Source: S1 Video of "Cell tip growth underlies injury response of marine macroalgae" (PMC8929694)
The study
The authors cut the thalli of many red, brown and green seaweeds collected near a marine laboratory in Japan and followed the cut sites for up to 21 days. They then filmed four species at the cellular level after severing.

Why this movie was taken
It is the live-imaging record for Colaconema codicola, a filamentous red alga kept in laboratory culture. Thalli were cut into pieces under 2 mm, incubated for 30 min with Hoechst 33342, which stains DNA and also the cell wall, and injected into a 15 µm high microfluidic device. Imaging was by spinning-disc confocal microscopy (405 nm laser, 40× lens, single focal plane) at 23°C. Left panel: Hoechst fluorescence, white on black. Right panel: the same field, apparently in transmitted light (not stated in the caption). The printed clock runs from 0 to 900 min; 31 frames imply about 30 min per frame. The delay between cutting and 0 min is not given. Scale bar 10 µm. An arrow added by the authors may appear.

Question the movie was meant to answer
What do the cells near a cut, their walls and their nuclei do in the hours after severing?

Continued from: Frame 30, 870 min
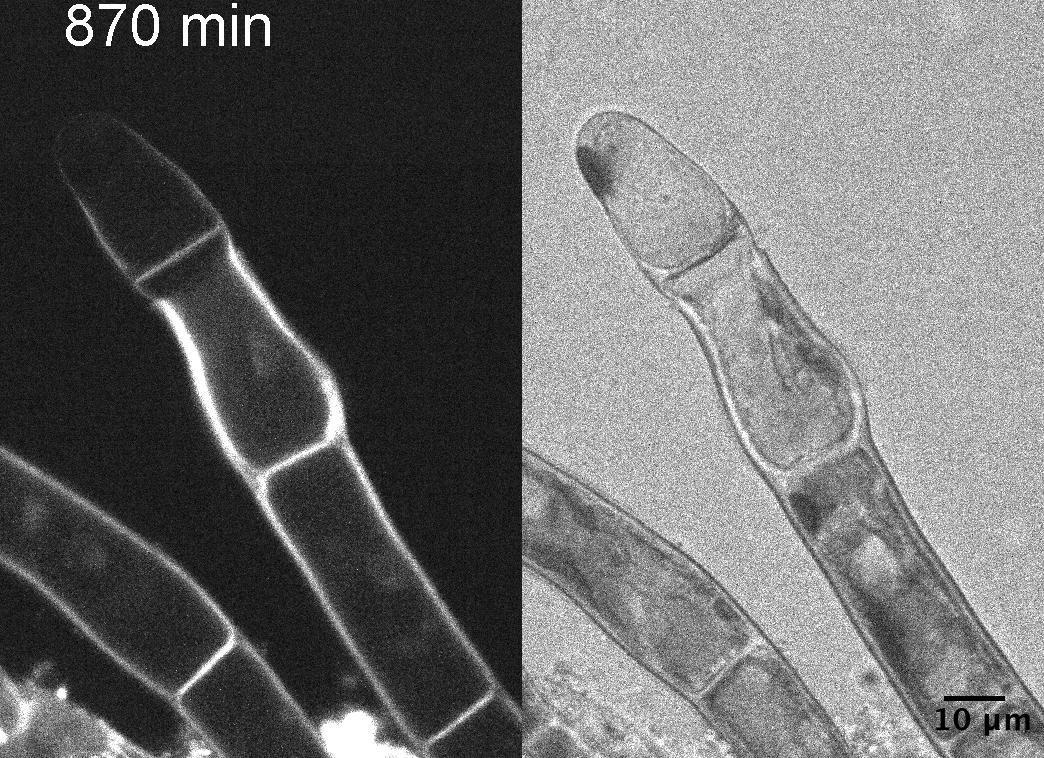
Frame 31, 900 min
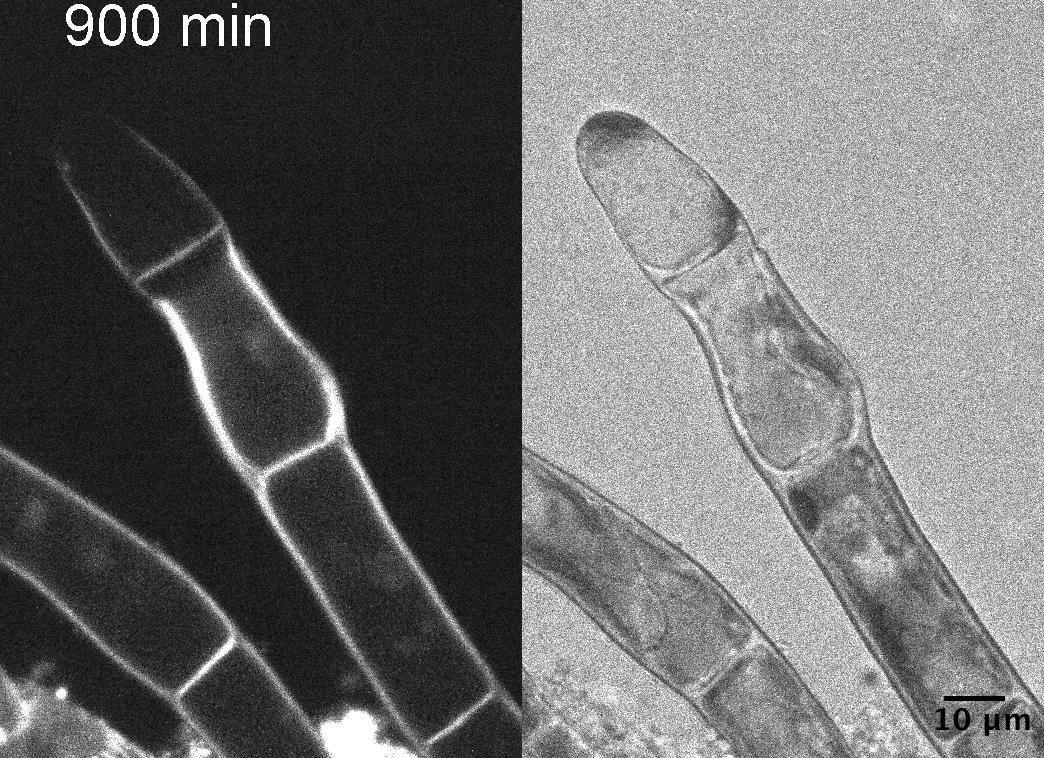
The tip cell keeps its dense, probably plastid-rich cytoplasm on the move without elongating. In 30 minutes the one-sided apical patch becomes a symmetric cap, and a second patch appears on the opposite flank, beside the new cross-wall. The large clear vacuole stays between them. The apical clump was therefore transient, which weakens the stress reading and suits a mobile layer shifting around the vacuole, some of it in and out of the focal plane. A cap at the apex would suit renewed growth, but a similar cap at 840 min came and went with none following.

The subapical cell gathers its dense cytoplasm on one flank again, and the compact Hoechst patch persists beside it, strengthening its reading as a nucleus. The tip cell shows no patch of nuclear size; its own nucleus probably lies outside this plane, but that is not shown. The cross-wall is unchanged.

By the end, the severed filament, already closed when filming began, has extended from the end cell and walled off a new tip cell, while the cell behind neither visibly lengthened nor divided. Whether growth resumes is not shown.

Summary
*Colaconema* filaments are chains of walled cells. After severing, the end cell must stay sealed, hold turgor and make a new growing tip. At 0 min its wall already ends in broken rims closed by a rounded, weakly stained dome, and a soft Hoechst patch in mid-cell is probably its nucleus. Until about 180 min the cell reshapes its cytoplasm and probable vacuoles without clear outgrowth. It then pushes out a new tip, slowly at first and at about 4-5 µm per hour from 270 to 570 min, gaining roughly 28 µm overall. The old rims and basal cross-wall stay put, and the projection narrows to a smooth cone, so turgor probably stretches soft wall near the apex. The probable nucleus shifts a few micrometres forward as the tip grows. At 540 min it is a compact, bright spot just behind the rims, probably condensed chromosomes, and a complete partition crosses the neck by 600 min, making a tip cell and a subapical cell. The partition's Hoechst staining strengthens until about 840 min. Tip growth stalls from about 570 min to the end, while both daughters keep rearranging their contents.

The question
The movie answers much of it. It is clear for walls and cell growth: the cut end is closed at 0 min, a weakly stained new wall extends past the unchanged old rims (180-570 min), and a new cross-wall appears by 600 min and matures over about four hours. The cell behind neither visibly lengthens nor divides. For nuclei it is moderate: one probable nucleus moves forward, condenses at 540 min just before the partition, and a patch is back in the subapical cell at 690 and 780-900 min. Separating daughters and a nucleus in the tip cell are not resolved in this single plane. Sealing precedes the movie, and the end cell could be the resealed injured cell or a neighbour growing through a dead cell's sleeve; the study's *Dasya* movie shows the second route. This is one filament without an uncut control.

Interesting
1. The new cross-wall forms about 4 µm beyond the broken rims, level with the original dome, assigning nearly all new growth to the tip cell. The condensed nucleus lay about 10 µm behind that site. The wound margin, the mitotic nucleus or cell length might set it. The position is clear; the cause is a guess. Cutting cells at different distances from their cross-walls while tracking nuclei would separate these.

2. The tip cell stalls for over five hours, beginning around division, while its dense cytoplasm keeps moving. In the *Dasya* movie, tip extension also pauses around a septation but resumes within about an hour, so division may start the pause without explaining its length. Imaging stress or device confinement could prolong it. The stall is clear; its cause is unknown. Varying light dose and channel depth, with longer filming, would test it.

3. The new cross-wall finally stains more strongly than the tip cell's flanks, hours after dye treatment. *Dasya* septa also become very bright within an hour or two. The wall may differ in composition or thickness, being built from both sides, or residual dye may have reached it better. The contrast is clear, its meaning uncertain. Restaining at the end, wall-specific probes and electron microscopy would help, and could reveal a pit plug.

